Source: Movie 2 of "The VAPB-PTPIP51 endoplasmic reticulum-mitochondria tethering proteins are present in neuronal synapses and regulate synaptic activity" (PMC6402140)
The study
The authors use cultured rat hippocampal neurons (from embryonic day 18, analysed after 20–23 days in culture) to ask whether contacts between the endoplasmic reticulum (ER) and mitochondria, and the tethering proteins VAPB and PTPIP51, have a role at synapses.

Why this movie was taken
It images ER-mitochondria contacts and synaptic vesicle dye together in living neuronal processes. Green is SPLICSs, a split-GFP sensor with one part on the outer mitochondrial membrane and one on the ER; it fluoresces only when the two are about 10 nm apart. Red is FM 4–64, a dye preloaded into recycling synaptic vesicles, which leaves when vesicles release their contents. No siRNA is mentioned for this movie. Single panel, both channels overlaid, live at 37 °C under perfusion. Electrical field stimulation is given at 30 s (methods: 30 Hz for 10 s). Printed clock is min:s, 00:00 to 06:02, about 2 s per frame. No scale bar is visible. Green arrows were added by the authors to mark sites of interest.

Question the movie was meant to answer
How do the ER-mitochondria contact signal and the vesicle dye signal behave before and after field stimulation, and how are they placed relative to each other?

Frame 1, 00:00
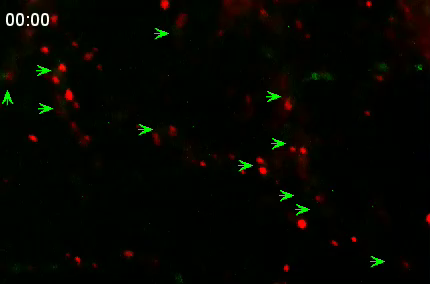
These hippocampal neurons are at rest, with their recycling vesicles still holding the dye loaded earlier. FM 4-64 marks many compact spots, some strung in rows as expected for presynaptic boutons along axons, and their differing brightness probably reflects differing numbers of loaded vesicles. More diffuse dye patches may be membrane-bound dye or out-of-focus material.

In a bouton, action potentials open voltage-gated calcium channels, and the calcium entry makes vesicles fuse, so loaded vesicles lose dye to the medium. Mitochondria supply ATP and buffer calcium. From other work, VAPB on the ER binds PTPIP51 on the outer mitochondrial membrane, holding the two organelles close enough for calcium to pass from ER to mitochondrion.

SPLICSs reports that closeness, and here it is sparse: a few elongated or small patches, with only faint or no signal at most arrowed sites, although several lie beside dye-filled spots. Contacts there are therefore few or below detection. Dye loading does not depend on transfection, so spots far from any sensor may belong to neurons lacking it.

The stimulus at 30 s will test whether firing empties these boutons and whether contacts nearby change. Split GFP binds tightly and matures slowly, so signal gain may lag behind contact formation and loss may be under-reported.

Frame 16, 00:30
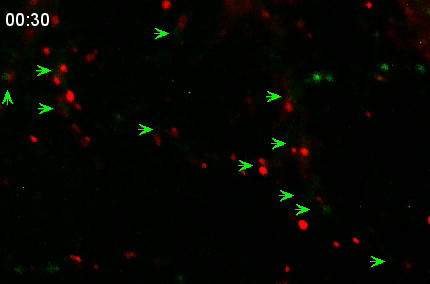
The boutons still hold most of their vesicle dye as the stimulus is due, but a slow loss has already begun. The brightest FM 4-64 spots are unchanged, although they sit at the display limit, which could hide a small decline. A typical dimmer spot has lost about 6% of its starting signal, falling steadily from about 00:10, and the diffuse dye patches have faded more. Slow washout from membrane, bleaching or spontaneous release could each explain this. The baseline is therefore falling gently, and only a faster or abrupt loss would point to evoked release.

SPLICSs also rises before any stimulation. Beside a small dye-filled spot near the paired lower arrows, a faint contact patch emerges from about 00:20 and persists, next to the vesicle cluster rather than on top of it. Contact patches along the upper-right process also brighten, the largest by more than half. Because split GFP needs time to reconstitute, these gains are probably existing contacts moving or coming into focus, not new tethering. Any later rise therefore cannot automatically be credited to firing.

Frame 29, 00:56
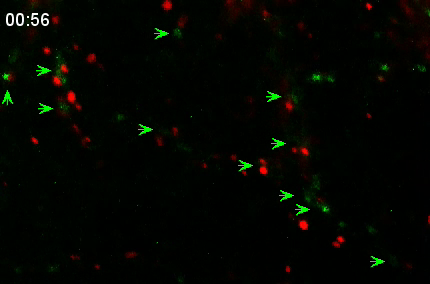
The ER-mitochondria contact signal rises beside many boutons during and after the stimulus, while most boutons keep most of their vesicle dye. SPLICSs builds gradually around the paired lower arrows, plainly from about 00:44, and new patches appear farther along that process. By 00:56 it also borders the dye-filled boutons on the left, still mostly adjacent to the vesicle clusters. Firing may bring ER and mitochondria closer, perhaps through calcium entry, but contacts already labelled could also move or come into focus. The steady patches along the upper-right process argue against a field-wide brightening.

FM 4-64 declines no faster across the field than it did before the train, so a typical spot still holds about 85% of its starting dye. The clear exception is a vesicle cluster at lower left, which loses about two-thirds of its dye between 00:44 and 00:50 while a nearby cluster and the contacts there change little. Evoked release just after the train could do this, though a vesicle packet may have moved away or left focus.

Near the lower right, the more distal of two dye packets travels along the process from about 00:34 and reaches its neighbour, probably by axonal transport, so not every spot is a fixed bouton.

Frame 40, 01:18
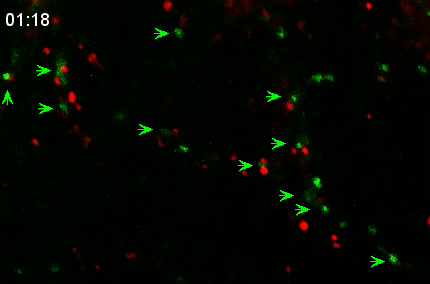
ER-mitochondria contacts keep strengthening well after the 10 s train should have ended, and now appear at sites that were nearly blank. SPLICSs rises in a staggered way: one contact patch along the central process is clear by about 01:04, the patch above the paired lower arrows condenses from diffuse to compact around 01:10, and the lowest arrowed site brightens steeply between 01:08 and 01:14. Beside the dye-filled pair just above, contacts reach the edge of the vesicle clusters, and by 01:18 a small one lies between two boutons at the neighbouring arrow.

Bouton calcium normally falls within seconds of firing, so slower tethering or organelle movement probably drives this. The steepest gains seem too fast for newly reconstituted GFP, favouring already-labelled contacts clustering or entering focus. The steady upper-right patches still argue against general brightening.

Vesicle dye keeps draining gradually rather than in a step: the brightest boutons look unchanged, but a typical FM 4-64 spot is down by about a fifth from the start. Contact signal is therefore rising while dye falls slowly, without a clear burst of emptying. The lower-right dye packets rearrange again, consistent with mobile vesicle clusters.

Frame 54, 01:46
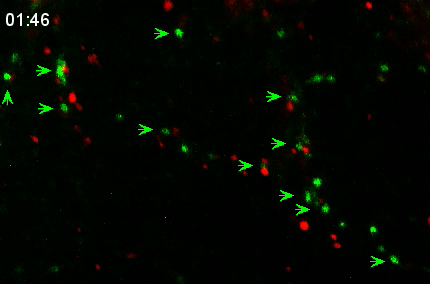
ER-mitochondria contacts keep building a minute after the train should have ended, now most strongly beside the left-hand boutons. There, SPLICSs changes from a diffuse haze into a dense, elongated patch, slowly from about 01:28 and faster by 01:42. Its shape suggests closely apposed ER along a single mitochondrion, probably through progressive tethering or clustering, although the organelle settling into focus could also sharpen it. Other contacts condense at different times: the upper of the paired lower sites by 01:22, the top-centre site around 01:42, and small patches farther along the lower-right process by 01:46. The upper-right patches do not share this rise, which favours local organelle changes.

Some boutons touching contacts lose dye. One small vesicle cluster beside the left-hand contact loses much of its FM 4-64, and the upper bouton of the arrowed pair with a contact between its members drops to roughly half its starting signal while the lower one stays bright. Late release, vesicle dispersal or local focus change could explain this. Spots without nearby contacts fade as well, and a typical spot now keeps about two-thirds of its dye, so contacts need not be responsible.

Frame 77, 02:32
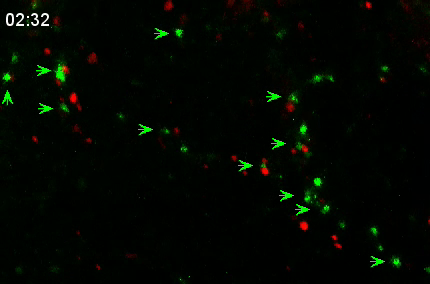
ER-mitochondria contacts now change from widespread strengthening to local redistribution, about two minutes after the stimulus. The clearest change is just above the central pair of dye-filled boutons. There, SPLICSs extends from a haze as a faint streak by 01:54, forms an elongated patch by 02:08, and tightens into a bright compact one by 02:24. Contact signal stays beside the boutons, so the whole cluster has not simply moved away. A labelled mitochondrion with its ER may be sliding or changing shape along the process, or a second contact site may be coming into focus.

Most other contacts have reached a plateau. The dense left-hand patch and the contacts along the central process hold, while the arrowed site below the left-hand patch weakens by about a quarter before starting to recover, so signal can also fall locally, whether by dispersal or focus.

Three of the brightest boutons still hold most of their FM 4-64, as does the cluster beneath the upper central contact. Elsewhere dye keeps draining, and a typical spot now keeps only about 60% of its starting signal. The loss is slow and site-specific, which fits bleaching, focus change or gradual release better than one burst of fusion.

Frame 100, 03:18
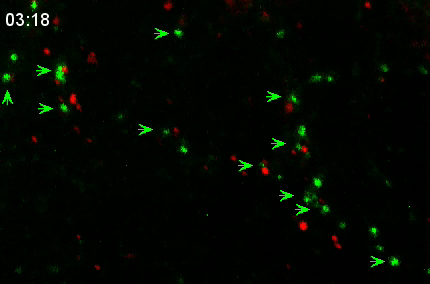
ER-mitochondria contacts mostly hold their plateau nearly three minutes after the stimulus, with a few still gaining signal locally. On the far left, a small SPLICSs haze above the arrowed bouton condenses into a bright, compact patch by about 02:56 and stays that way. The arrowed contact below the dense left-hand patch, which had weakened, rebounds by about 02:40 and then holds. That recovery argues against bleaching as the main cause of its earlier dip. It fits a labelled mitochondrion and its ER shifting or changing shape, or drifting through focus, better than tethers being lost and remade. The contact beyond the central arrowed site also strengthens slightly.

The dense left-hand patch and the compact contact above the central boutons persist, so these appositions last far longer than the train, perhaps helped by the sensor's tight binding.

The arrowed pair with a contact between its members shows two fates side by side: the upper bouton is now down to about a third or less of its starting FM 4-64, while the lower one stays bright. Because they share nearly the same place and focus, local release or vesicle dispersal becomes more plausible for the upper one, but bleaching would also erase a smaller dye load from view first.

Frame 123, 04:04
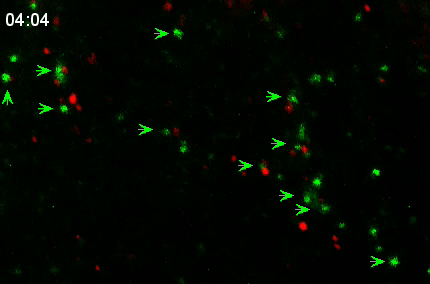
ER-mitochondria contacts now look mobile as well as long-lived. To the right of the central process, a faint SPLICSs streak slides a short way along its own axis toward that process, is clearly elongated by about 03:40, then rounds into a bright, compact patch between 03:48 and 03:56 and stays there. This looks like a mitochondrion moving along a thin neurite with its attached ER and then stopping, perhaps turning or settling into focus. No dye-filled bouton lies beside it, so contact signal can gather away from detectable vesicle clusters. Near the uppermost right dye spot, another contact builds from a faint streak over most of this interval and condenses by 04:04, which also fits an organelle arriving or coming into focus.

The compact contact above the central boutons does the reverse, loosening after about 03:34 into a dimmer, elongated streak. Probably the organelles are changing shape or tilting rather than untethering.

The dense left-hand contact persists but dims slowly, and the bouton touching its upper part begins to lose FM 4-64, while the bright bouton just below keeps its dye. That contrast points to something local, such as release, vesicle movement or a small focus shift, rather than uniform bleaching.

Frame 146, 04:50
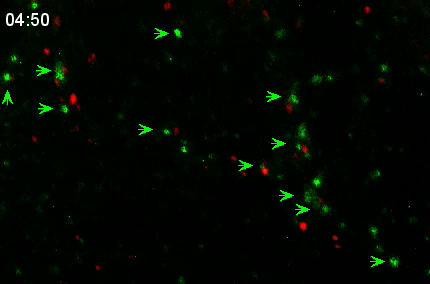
The neurons keep most of their ER-mitochondria contacts beside boutons, about four minutes after the stimulus, while faint contacts begin to appear elsewhere. The solitary patch to the right of the central process stays bright to about 04:16, then spreads and falls to less than half by 04:50 without moving away. The patch near the uppermost right dye spot slips a little farther from that spot and dims, but is still present at 04:50. Because most arrowed SPLICSs patches hold over the same seconds, general bleaching is unlikely. The labelled organelles probably turned, spread or left focus, though real separation cannot be excluded. Meanwhile small, weak patches emerge at scattered sites, several beside the upper and central parts of the process and others far from any bouton. Their spread across the field suggests a slow focus change or accumulating sensor signal more than a synaptic response.

Dye loss is now plain at individual boutons. The left member of the central pair falls to about a fifth of its starting FM 4-64 while the right member stays bright, and the bouton touching the dense left-hand contact falls to about a third. The brightest boutons elsewhere persist, so neighbouring vesicle clusters with contacts beside them do not share one fate.

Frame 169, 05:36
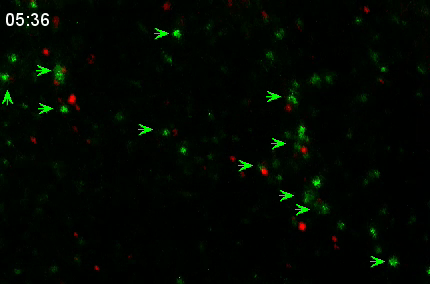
The neurons keep their established contacts while weak new ones spread: five minutes after the train, ER-mitochondria contacts have not returned to their sparse starting level. SPLICSs persists at most arrowed sites, still mainly beside the vesicle clusters. This fits long-lived tethering, but in other work the sensor's fragments dissociate so slowly that a loss of contact may not show (PMC5988678), so persistence alone does not prove a lasting response to firing.

The main change is away from the arrows. Faint patches multiply and strengthen across the field, clearest between about 04:50 and 05:16, many with no detectable bouton beside them. Newly reconstituted sensor, organelles arriving, or a slow focus change could each produce them. Above the upper central site, one such patch grows clearer through the interval, while the elongated contact above the central boutons only flickers in brightness.

Three of the brightest boutons keep roughly 70% of their FM 4-64, including one below the paired lower contacts with only faint SPLICSs beside it. Many other spots now hold a third or less of their starting dye, with or without adjacent contacts. Dye retention therefore does not track contact signal here, and release cannot be separated from bleaching and focus change.

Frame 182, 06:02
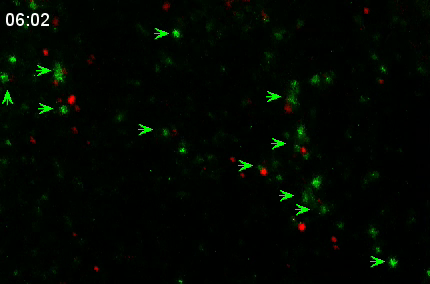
The neurons end the movie with ER-mitochondria contacts still beside many boutons, five and a half minutes after the stimulus. SPLICSs persists in the dense left-hand patch and at most arrowed sites, and the patch above the upper central site is now stronger, so that two contacts lie close together there, as neighbouring parts of one mitochondrion might. A few contacts away from the boutons dim modestly, perhaps through bleaching or focus. The contact above the central boutons loosens again within seconds, so its tightening at 05:36 was probably flicker rather than remodelling.

Vesicle dye has drained a long way by now. A typical FM 4-64 spot keeps about 30% of its starting signal, and about a quarter keep less than a tenth, including the upper bouton of the arrowed pair and the left member of the central pair. Three of the brightest boutons keep roughly 70%, though the display limit could hide part of their loss.

Over the whole recording, contact signal rises mainly after the stimulus and lies next to vesicle clusters. This fits activity-promoted tethering near synapses, but some gains preceded stimulation and dye fell steadily from before it. Without an unstimulated comparison, the movie alone cannot establish the cause or a role in release.

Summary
In these neurons, ER and mitochondria meet at close contacts that can pass calcium between them, while boutons hold vesicles that fuse when firing admits calcium. At rest (00:00), SPLICSs marks few contacts and FM 4-64 marks many vesicle clusters. Contact signal rises a little before the 30 s stimulus. It rises more widely from about 00:44 and strengthens site by site until roughly 02:10, long after a 10 s train should have ended. Many contacts border vesicle clusters. Most arrowed contacts then persist to 06:02, some dimming slowly, while individual patches move, tighten or loosen; from about 04:30 many faint ones appear across the field. The rise fits activity-promoted tethering, but organelle movement, focus and slow, tightly bound split GFP could contribute. Vesicle dye falls gradually from before the stimulus: a typical spot keeps about 85% at 00:56, half at 03:18 and 30% at 06:02. Three of the brightest boutons keep roughly 70%, while others nearly vanish. Release, bleaching and focus change cannot be separated for most of this loss.

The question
The movie answers this partly. Placement is clearest: at many arrowed sites SPLICSs lies beside or partly overlaps FM 4-64 clusters (01:18, 02:32), though some contacts have no detectable cluster nearby and some bright clusters have little contact signal. The summed signal of the contact patches grows by about a third before stimulation, then to more than four times its starting level by about 02:10, and stays near that to 06:02. The paper's other stimulated recording, of SPLICSs alone, is nearly flat for about 40 s and then also climbs for minutes, so the delayed rise recurs. Vesicle dye shows no step across the field at the train; its rate of loss is similar before and after. One lower-left cluster is an exception, losing about two-thirds of its dye between 00:44 and 00:50, as evoked release might do, although transport or focus could too. Dye left at the end does not clearly differ between spots near contacts and spots far from them. Without an unstimulated control, the movie cannot show that firing caused either change, or that contacts affect release.

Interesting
1. Contacts strengthen at different times, from about 00:44 to beyond 02:00. Tethering may follow local calcium or organelle arrival rather than firing directly. Confidence is moderate for the timing, low for the cause. Image calcium, a mitochondrial marker and a reversible contact sensor together in z-stacks, with unstimulated controls.

2. Two touching boutons with a contact between them part ways: by 03:18 the upper has lost about two-thirds or more of its dye, and by 06:02 nearly all, while the lower keeps most. Release may differ between neighbours, though a smaller dye load would fade from view sooner. Confidence is high for the difference, low for release as the cause. Repeat with a vesicle pH reporter, a contact sensor and calcium-free controls.

3. A contact patch away from any visible bouton slides and rounds up between about 03:20 and 03:56, then loosens after 04:16. ER may remain attached to a moving mitochondrion, although focus could mimic this. Confidence is moderate for the movement, low for its cause. Track separate ER and mitochondrial markers in three dimensions, with and without microtubule disruption.

4. Of two dye-filled packets at lower right, the distal one starts moving at about 00:34 and reaches the other by 01:00. Axons may be sharing vesicles between boutons; in other hippocampal neurons a mobile pool exchanges about 4% of vesicles per minute between terminals (PMC2908741). Confidence is high for movement, low for sharing or a link to firing. Photoactivate a vesicle protein in one bouton and follow it into neighbours, with and without stimulation.

